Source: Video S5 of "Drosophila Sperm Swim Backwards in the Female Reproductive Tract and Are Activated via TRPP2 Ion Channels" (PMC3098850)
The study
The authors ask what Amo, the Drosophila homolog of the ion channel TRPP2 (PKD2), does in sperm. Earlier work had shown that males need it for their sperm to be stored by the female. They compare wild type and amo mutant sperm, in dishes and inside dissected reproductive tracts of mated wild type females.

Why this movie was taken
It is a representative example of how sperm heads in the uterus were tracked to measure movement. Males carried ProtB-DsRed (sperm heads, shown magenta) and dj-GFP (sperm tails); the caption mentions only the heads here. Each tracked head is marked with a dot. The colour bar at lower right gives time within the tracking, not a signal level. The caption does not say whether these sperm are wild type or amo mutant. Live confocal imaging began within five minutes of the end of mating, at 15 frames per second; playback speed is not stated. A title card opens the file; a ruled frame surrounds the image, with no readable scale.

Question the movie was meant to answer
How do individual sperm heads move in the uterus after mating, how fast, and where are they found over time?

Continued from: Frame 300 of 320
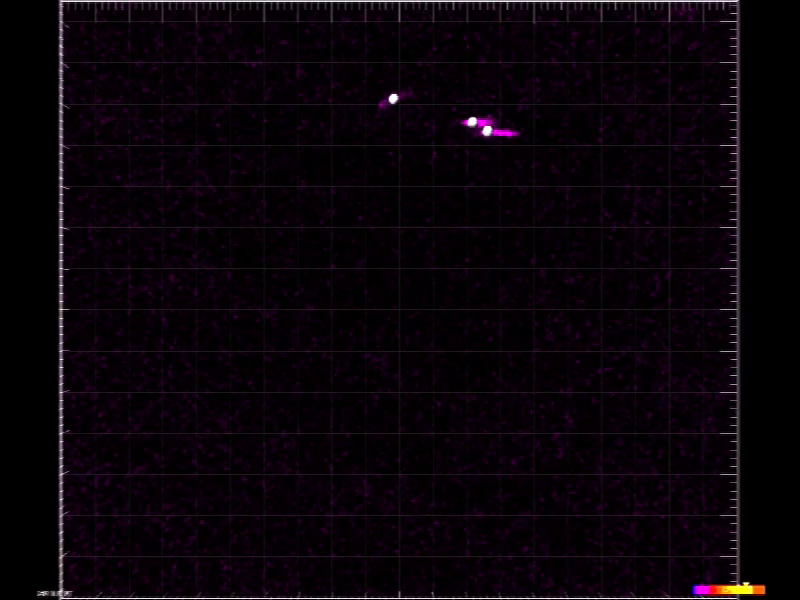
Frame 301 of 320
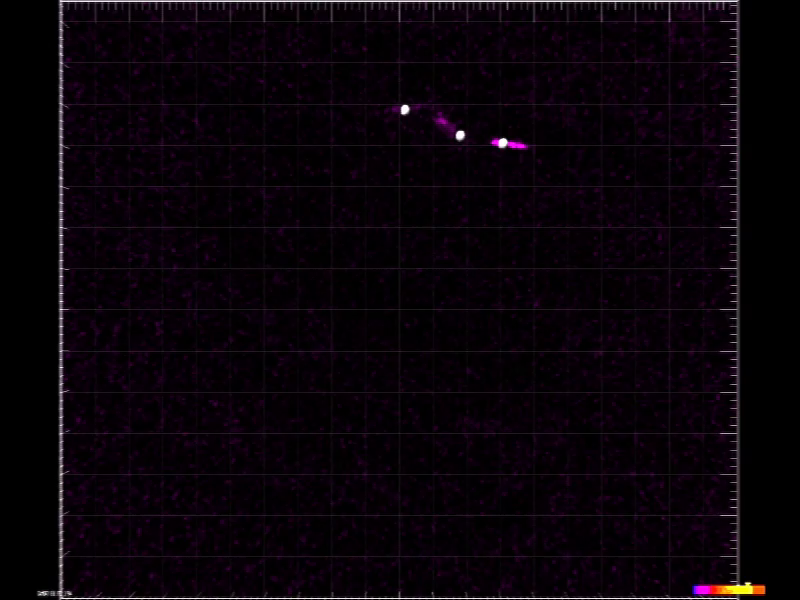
The two sperm that lay alongside each other have slipped apart within this step, so neither their heads nor their unseen tails were locked together. Their centres separate from under one head length to about one and a half. The dimmer sperm travels about 0.7 head length back toward the follower, matching the distant sperm's earlier heading, so crossing is now the better-supported account, though the identical ProtB-DsRed labels cannot prove it. Its nucleus also swings by roughly 35 to 40 degrees and blurs, probably because a flagellar bend levers it around and partly out of the optical section. Its dot lands at the trailing end and understates this travel.

The presumed leader stays sharp but moves less than half a head length, largely sideways. The faint follower shifts by a similar amount in a similar direction, so local flow or tissue movement may contribute to both. It cannot account for the third sperm's opposite travel, which still favours separate flagellar drive or pulling by a neighbour's tail.

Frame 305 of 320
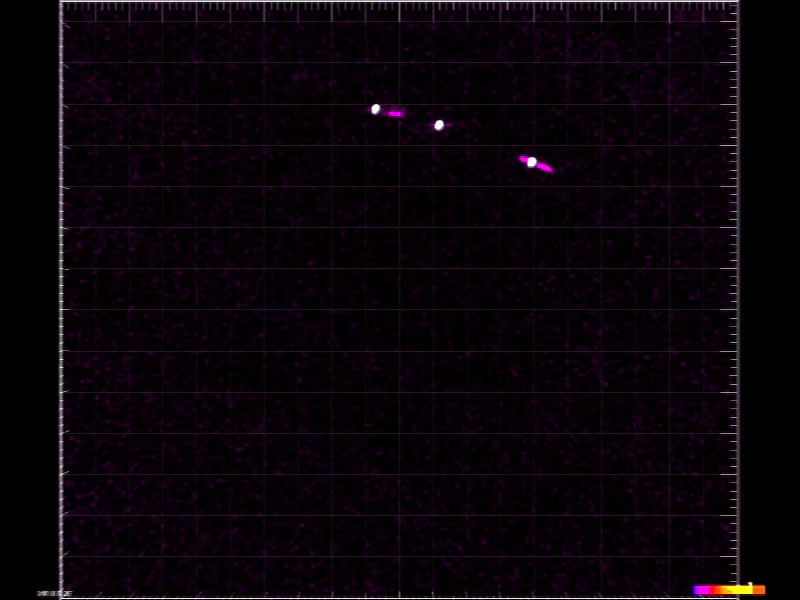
The distant sperm now probably passes the follower as well: two ProtB-DsRed labels converge near the follower's site, then separate to either side. If each kept its heading, the distant sperm covers roughly 1.5 head lengths in two image steps, near 110 µm per second, and the follower about 0.9 in the opposite direction. A mutual rebound would need both to reverse, so I favour crossing, though identity is lost where the labels overlap. Passing two sperm without visibly stalling suggests its long, unseen tail is not tightly snagged.

The distant head also swings into line with its path and regains a sharper label, probably as it settles flatter into the optical section. The leader curves away, covering about three-quarters of a head length, and its axis rotates about 15 degrees toward its travel. Its earlier sideways shift was therefore probably the start of a turn, not just flow. Leader and follower still travel broadly alike, so flow may contribute, but opposite travel beside the follower again favours separate drive.

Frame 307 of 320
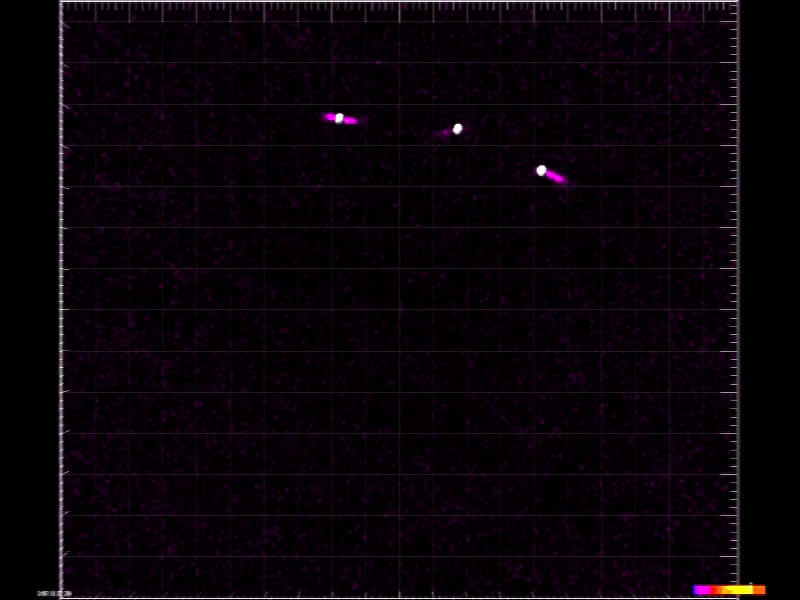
The distant sperm makes its fastest move so far, sliding away from the follower on a heading only about 20 degrees from its last, which is what crossing predicts. Its sharply labelled nucleus covers about 1.1 head lengths in one image step, a burst near 170 µm per second, and the gap to the follower roughly doubles to nearly three head lengths. Its axis stays nearly fixed and lies about 15 degrees off its path. Its flagellum therefore probably delivers mostly lengthwise force with a small sideways push, although a neighbouring tail could still be dragging it.

The leader moves only about half a head length while its nucleus tilts slightly further toward its path, so its turn probably continues. The follower advances less, perhaps a third of a head length, but its ProtB-DsRed label is too faint to measure well. Both move in a broadly shared direction, so flow may contribute to them, but not to the sperm travelling the opposite way more than twice as far. Dots shifting along the heads understate the leader and the distant sperm and overstate the follower. Which end bears the tail remains unknown.

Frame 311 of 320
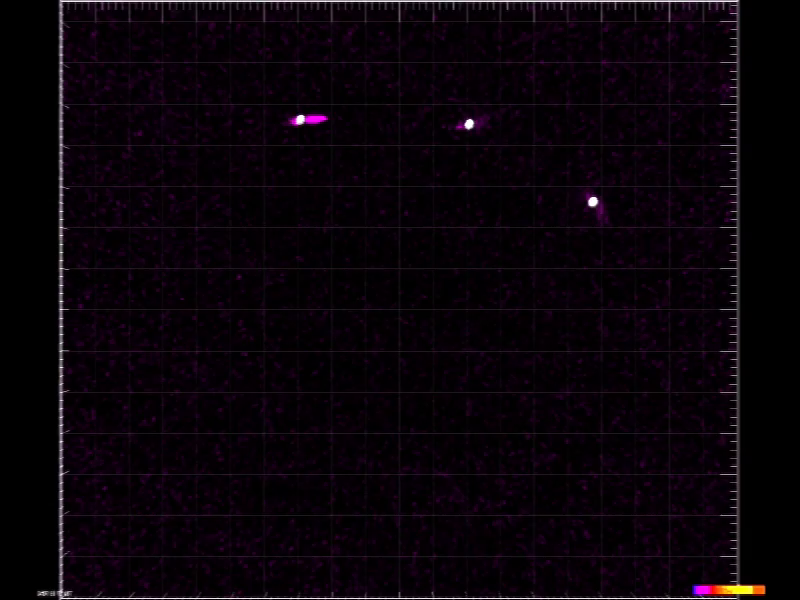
The sperm change pace in opposite senses: the distant one slows while the leader speeds up. The distant head advances just over 0.4 head length per image step, little more than a third of its recent burst. Its label stays sharp, so this is not loss of focus. Its axis rotates about 10 to 15 degrees into line with its path, so the sideways push has largely gone; weaker net thrust or drag on its unseen tail could explain the slowing.

The leader covers about 0.6 head length per step, near 100 µm per second on the same assumptions. Its nucleus swings roughly 30 degrees, overshooting its path, while its ProtB-DsRed dims and spreads, probably because a flagellar bend levers it around and out of the section.

A surge of flow could slow one and speed the other, but the follower between them shows no clear acceleration, though it is faint. Its dot stalls while its label creeps forward, so it has not paused.

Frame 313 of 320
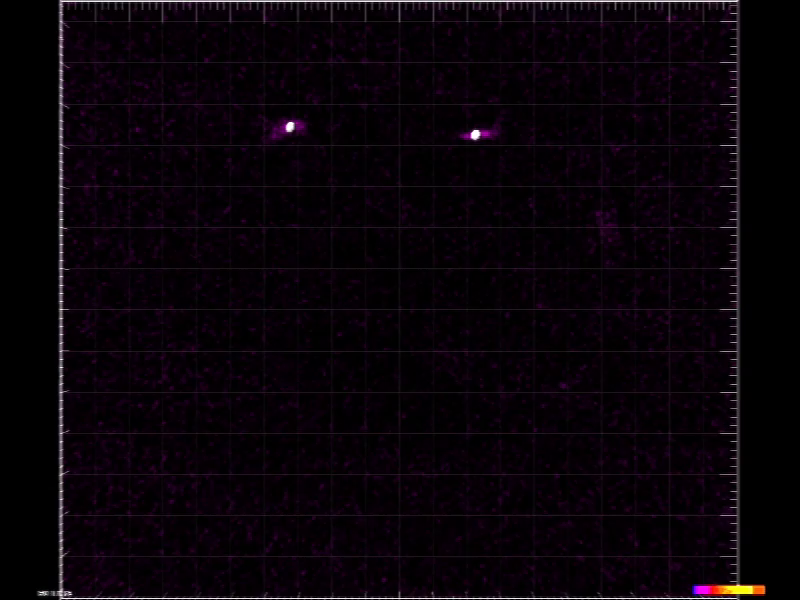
The three sperm all bend toward the same side of the tract in this single image step, although the distant one still travels roughly opposite to the others. A small tissue shift or flow, perhaps a quarter of a head length, could therefore contribute to all three, but the remaining opposed travel still favours separate drive.

The distant sperm stays slow, covering about half a head length, and its nucleus turns roughly 10 degrees, about as much as its path. Because axis and path turn together, it is probably being steered by its flagellum rather than only pushed sideways; its ProtB-DsRed dims as it probably tilts or leaves the section. The follower regains signal and advances about a third of a head length, partly sideways, as its nucleus levels; its weak label was therefore a matter of depth or tilt, not a stalled cell.

The leader survives only as an undotted, diffuse patch. It lies about 0.6 head length farther along its curving course, close to its pace in the previous steps, so the sperm has probably left focus without stopping.

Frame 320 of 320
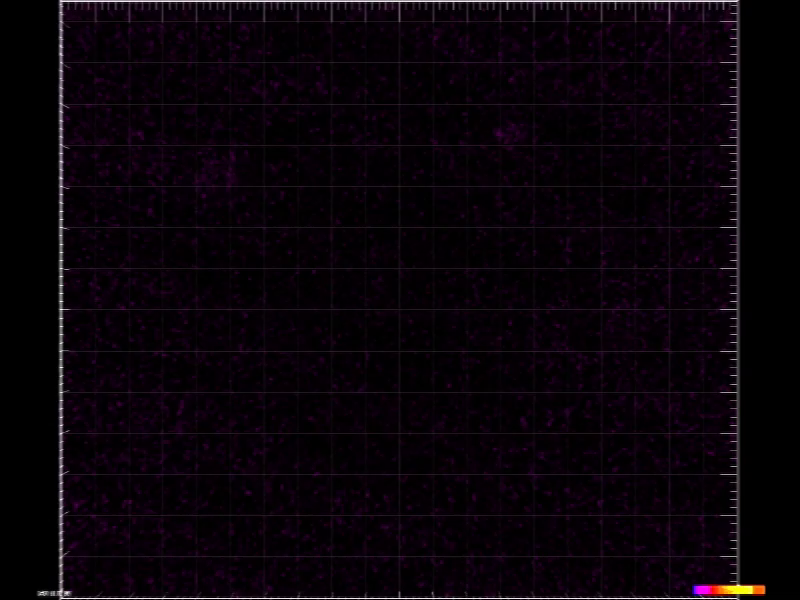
The three sperm take increasingly different courses as they leave the optical section, so the sideways motion they seemed to share did not last. The follower first drifts further toward that side, its ProtB-DsRed sharpening as the nucleus lies flat. Within one image step, about 67 ms, its label then collapses and shifts back the other way by about a quarter of a head length. The other two keep going, so one tissue shift or current cannot explain all three. A flagellar bend probably levered the follower's head out of the plane, though a neighbouring tail could have.

The distant sperm, although blurred, covers about two-thirds of a head length per step before slowing, and its path curves. The leader's faint label briefly strengthens and lines up with its curving course, so its turn continued after its dot was lost.

The tracks end because heads leave focus, not because motility has stopped. Over these few seconds, independent motion is well supported, but tail-first swimming, Amo's role and storage remain untested here.

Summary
Each sperm is a needle-like, protamine-packed head joined to a flagellum nearly 2 mm long. Dynein-driven bending of that flagellum should push or pull the head through the crowded uterus. Only ProtB-DsRed heads are labelled here, so the force has to be inferred from their paths. Frames 1 to 180 are title cards, and frames 181 to 240 hold one still copied from early in the recording. The live sequence, frames 241 to 320, is 43 images, or just under three seconds of sperm life. One head enters the section at its start and by frame 277 has glided along a smooth curve. A second label resolves into two heads by frame 283; they travel in file at unequal speeds while the first sperm turns toward them, sometimes moving sideways. Around frames 298 to 301 that sperm probably passes the leader, and by frame 305 the follower, travelling the opposite way. By frame 320 only diffuse patches remain, as heads leave the optical section. Independent propulsion is the best explanation, though dragging by unseen tails remains possible.

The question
Partly answered. Frames 247 to 313 show that individual heads move, mostly sliding near their long axes, but also turning, moving sideways and changing pace within fractions of a second. With images 67 ms apart and a 10 µm head, a length that fits the scale bar in the paper's Video S3, the first sperm and the leader sustain roughly 60 to 70 µm per second. The follower is often slower, and the first sperm reaches about 110 µm per second, with one step near 170, as it passes the others. Dots switching ends make single dot steps unreliable. Opposed travel in frames 298 to 307 shows that no single current or wall movement carries all three. Location over time is answered only within this small section, because no anatomy is visible. Swimming direction is not answered: a faint thin line behind the first head (frames 253 to 264) may be a tail, but its owner is unknown. In the paper's Videos S3 and S4, single wild-type and amo mutant sperm both move tail-first. Genotype effects and entry into storage are not tested here.

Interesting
1. Sperm probably pass at close range without visibly stalling (frames 298 to 305). Their tails may slide past one another rather than tangle, perhaps eased by seminal fluid. Confidence is moderate, since identical labels make identity uncertain. Mating females in succession to males with differently coloured heads, and filming tails, would test this.

2. Heads swing and move sideways (frames 288 to 295). A flagellar bend near the head joint may steer the sperm; a neighbouring tail could instead pull it. I am fairly sure of the motion, unsure of the cause. Fast volumetric imaging of dj-GFP tails with the heads would separate these.

3. Two heads emerge from one spot and travel in file, with a widening gap (frames 281 to 292). They may share a channel between aligned tails while driving themselves. Confidence is low with one pair. Tracking many pairs, and comparing head headings with local tail alignment, would test whether following exceeds chance.

